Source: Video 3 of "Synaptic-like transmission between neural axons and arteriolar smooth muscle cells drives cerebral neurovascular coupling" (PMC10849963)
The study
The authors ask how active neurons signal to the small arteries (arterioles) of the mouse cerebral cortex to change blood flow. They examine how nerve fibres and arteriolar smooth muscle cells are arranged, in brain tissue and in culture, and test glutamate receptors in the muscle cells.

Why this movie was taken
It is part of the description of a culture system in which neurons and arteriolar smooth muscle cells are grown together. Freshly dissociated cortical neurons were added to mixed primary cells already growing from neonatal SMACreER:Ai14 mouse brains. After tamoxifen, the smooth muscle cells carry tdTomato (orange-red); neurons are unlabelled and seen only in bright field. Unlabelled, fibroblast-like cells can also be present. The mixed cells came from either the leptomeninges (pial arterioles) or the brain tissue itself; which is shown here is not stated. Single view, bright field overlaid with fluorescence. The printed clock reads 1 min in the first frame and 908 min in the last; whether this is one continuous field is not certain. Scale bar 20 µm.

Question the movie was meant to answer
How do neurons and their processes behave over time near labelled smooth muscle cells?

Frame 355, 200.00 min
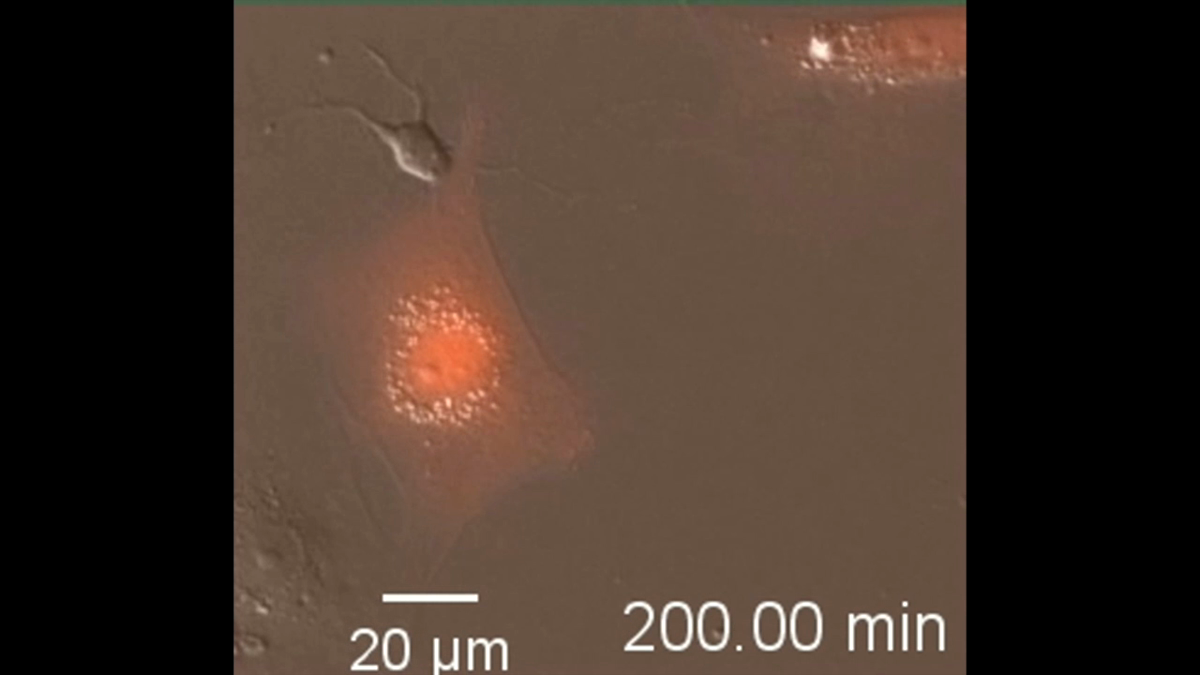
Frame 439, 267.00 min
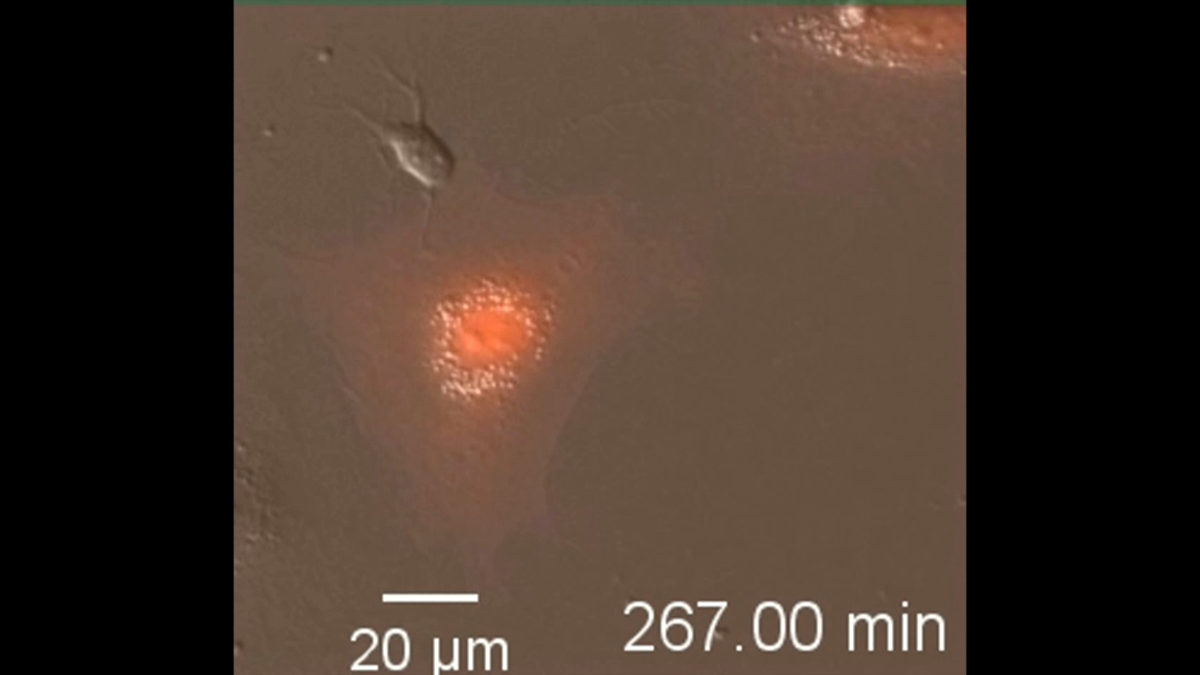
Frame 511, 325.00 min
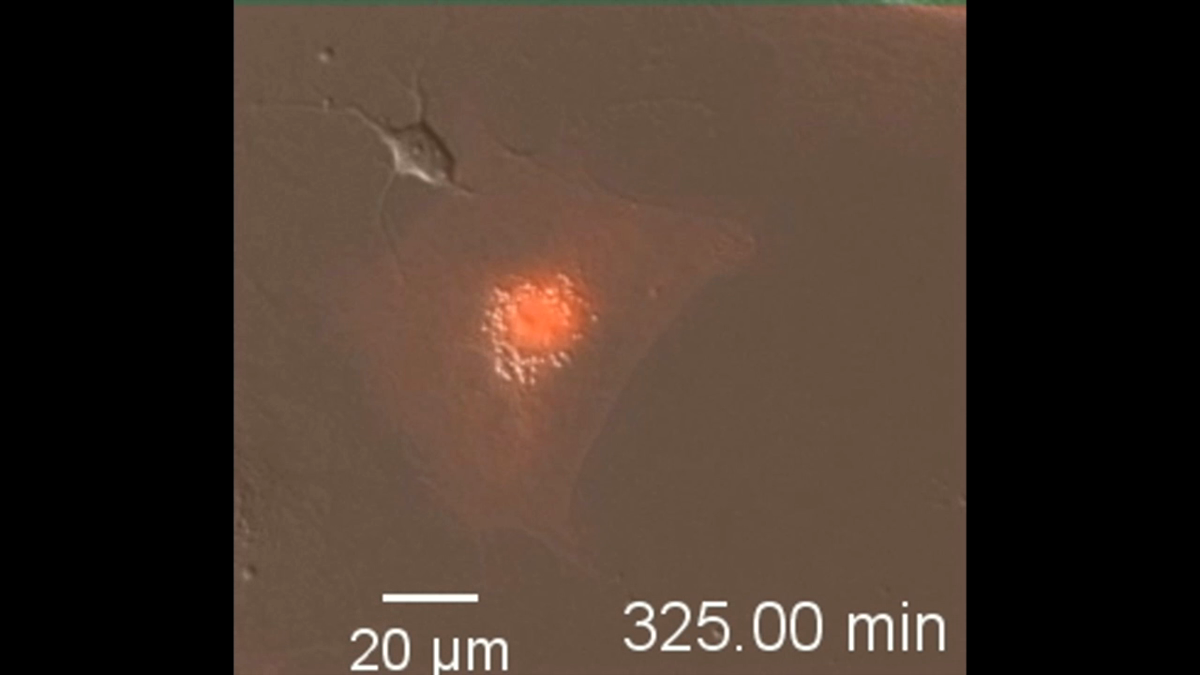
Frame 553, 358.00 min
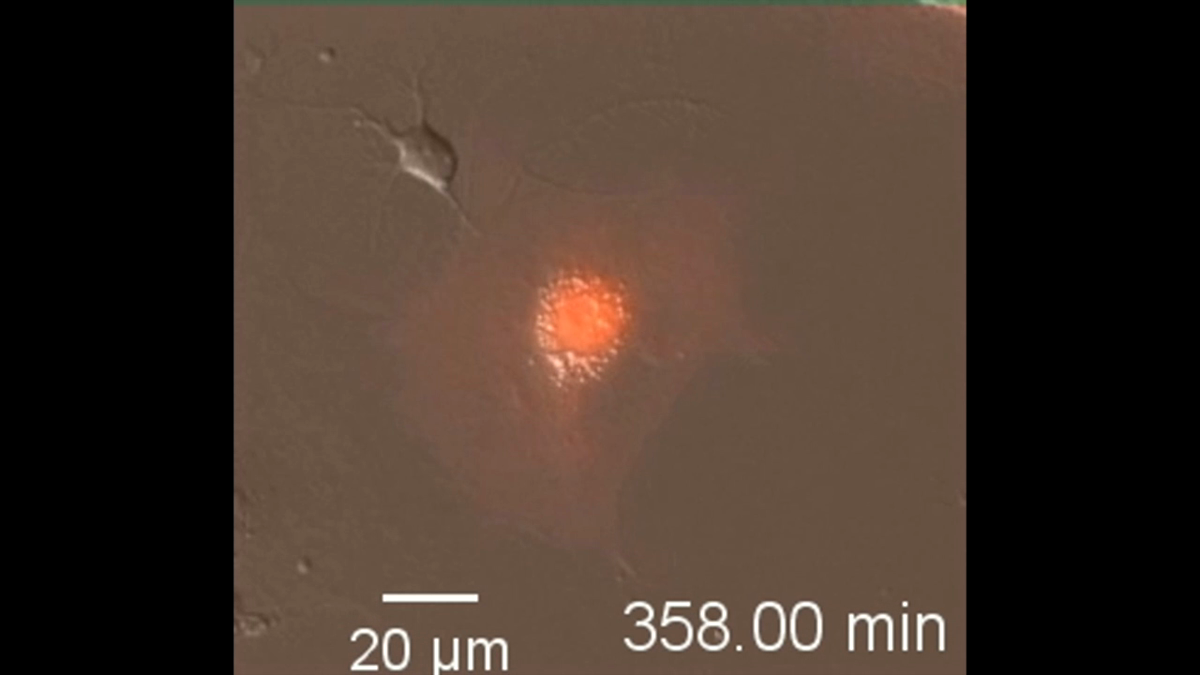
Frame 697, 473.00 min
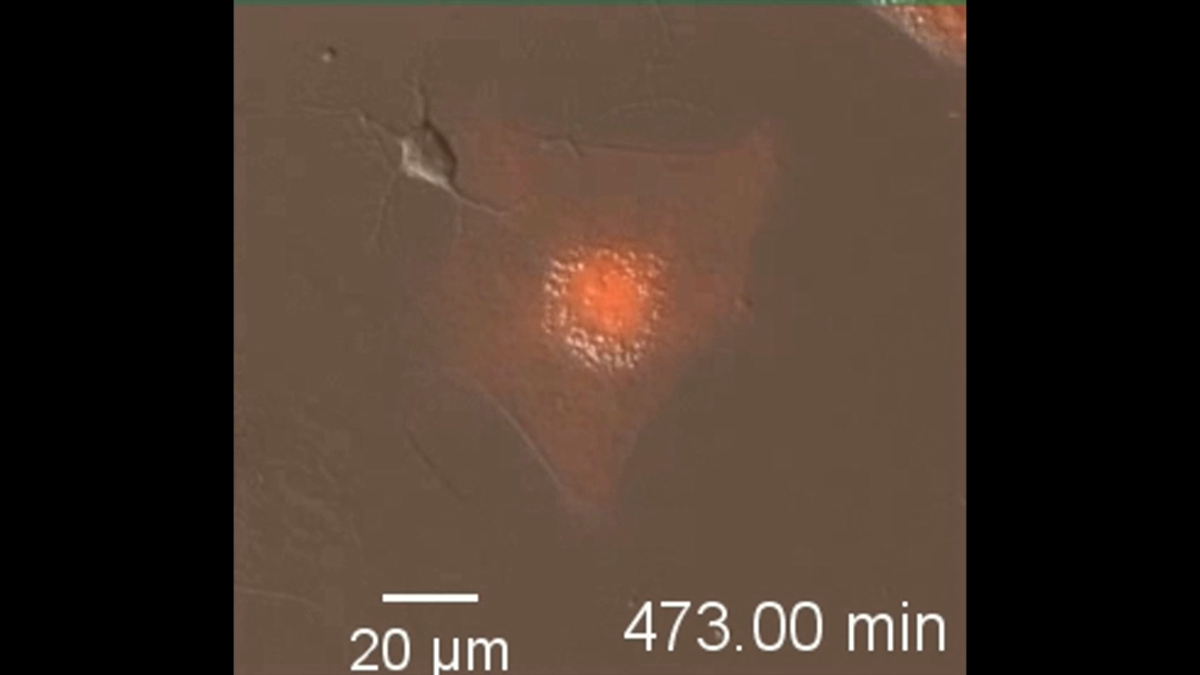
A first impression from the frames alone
The muscle cell sends its arm along nearly the same lane past the soma in three separate episodes. Frames: an arm lies beside the soma at about 140-233 min, again from about 493 to 752 min, and again by 848-908 min. Its tapered tip returns to within a few micrometres of the same lateral position (estimated from the sheets), although the nuclear region has meanwhile moved tens of micrometres and the arm was withdrawn between episodes. Known: migrating cells can leave matrix, membrane or retraction fibres that guide later protrusion. Inference: the substrate may carry a memory of the first arm, or the soma or its processes may guide or steer the protrusion. The notes treat each visit separately.

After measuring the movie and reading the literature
Muscle cell re-extends an arm past a neuron
In one 15-hour movie a single cultured artery muscle cell pushed an arm past the same side of one neuron three times, within about 4 micrometres of the same sideways position although its nucleus moved far more, but one cell cannot show whether the neuron, a track on the dish or an anchored cell corner set the position.

Neither proposed cause, a memory on the dish or steering by the neuron, can be tested in this movie: it holds one muscle cell and one neuron, with no neuron-free cell, stain or ablation. What can be tested is whether the arm came back, and where.

It did, three times, with corrected dates. The cell reached the soma base at about 120-150 min, flanking both sides, and first passed it at 195-238 min. It withdrew below soma level; a blunt corner returned at 310-356 min. From 411 min a corner stayed past the soma, becoming a tall arm at 566-735 min, shortening, and rising again at 848-908 min. So only one of two gaps was a full withdrawal. The arm's left edge agrees within about 4 µm across visits while the nucleus ranged over 60 µm. Finer agreement is not claimed, because drift was judged only by eye.

Is the lane special? By number of visits, no: other edges and corners are revisited as often or more, and rotating the pattern gives similar counts. By lateral steadiness, yes within this cell: the topmost point had an interquartile range of 4.3 µm and hardly followed the nucleus (slope 0.22), against 16.5 µm and 1.32 for the bottom point. Clipping at the picture's top may flatter this.

The likeliest reading, an inference, is one long-lived, adhesion-held corner beside a soma the cell seldom overlaps. Its angle drifts smoothly and its edges are concave cables. Against it, the lane was truly emptied once, early redness overlapped the soma, and an equally persistent bottom corner did travel with the nucleus.

A left-behind track has mixed support. In the first gap none was detected at 242-262 min; a thin spike appeared at 268-300 min and the broader edge followed, resembling the fibroblast sequence of filopodium then lamellipodium. In the second gap faint lines stand out in one row band and repeat in split averages, but fail to exceed controls clearly in the neighbouring bands and are weak in short windows; a dim cell fringe could produce them. A protein footprint, known in other cells, would be invisible.

The paper's Fig. 2a shows two of these poses without comment; the 126 min panel resembles the movie near 219-228 min. Supplementary figures were unavailable, and two other culture movies cannot test repetition. What remains is a real but single-cell recurrence of a known kind, cause undecided.

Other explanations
1) Track left by the earlier arm (about 25%). For, 1 of 2 gaps: at 762-838 min faint vertical lines lie in the vacated lane at x about 240 and 254 px, rows 70-95 (z 11.2 and 7.0; control maximum 2.8), present in odd and even frames and both halves, with no candidates at 1-110 min. Against: at rows 95-120 the gap-2 line (z 9.0) hardly exceeds its control maximum (8.1); at rows 45-70 it equals it (5.3 and 5.3) and nearly vanishes in the second half (2.5); an off-lane line at 217 px scores 6.5 and the one at 275 px lies at the cell's edge; short-window responses in gap 2 were only 1.8-4.4 at 760-840 min, against up to 3.2 before any visit. A dim cell fringe is not excluded. In gap 1 no lane line passed the cutoff at 242-262 min, though the same measurement found one clearly at 268-300 min (z 13.4, control 4.8), which therefore looks newly extended rather than left behind.
2) Guidance by the soma or its processes (about 20%). For: the lane's left edge stays about 11-20 µm from the soma reference. Against: visible neurites cross the lane and change between visits; no neuron-free control, n = 1 neuron.
3) Chance in a cell with few corners (about 5%). For: visit counts are ordinary under rotation. Against: lateral spread about four-fold below the bottom point.
4) Pre-existing fibre in the lane: not seen in the 1-110 min average, where other neurites are. Splice: no evidence. Drift: not formally measured, about 2 µm by eye.

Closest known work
Nearest: PMC8257581 (opened): MDCK, Caco2 and, more mildly, RPE1 cells leave long-lived footprints, including fibronectin and laminin in MDCK, and return to visited ground. Same: reuse of visited substrate over hours. Differs: whole-cell trajectories with conditioned-substrate tests and hundreds of tracks. Left as new: only the setting, one arm of one brain arteriolar muscle cell beside a neuron, without proof of a footprint. PMC4167701 (opened): fibroblast lamellipodium advances along a filopodium and cycles near its adhesion; resembles the thin spike then broader edge at 268-346 min (1 of 2 returns). PMC7465517 (opened): new pseudopods start near earlier ones through memory inside the cell. PMC6098834 (opened): glia extend and re-extend around neuron somas in zebrafish; true ensheathment, unlike here. Abstract only: PMC6157320.

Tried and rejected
Counting visits per pixel as proof of lane preference: came out against it. Rotating all corner tracks: 4-8 episodes at the best site, so recurrence is not unusual; it does not test lateral precision. Corner tracks chosen by angle and x limit could bias precision, so direction-free extreme points at three thresholds were used. Retraction fibre surviving gap 1: not seen at 242-262 min. The 0.6 µm agreement in the high lane is withdrawn as evidence: below the drift uncertainty. z values where control columns contain neurites (notably rows 20-45) were not relied on. First script ran out of memory, losing the drift test.

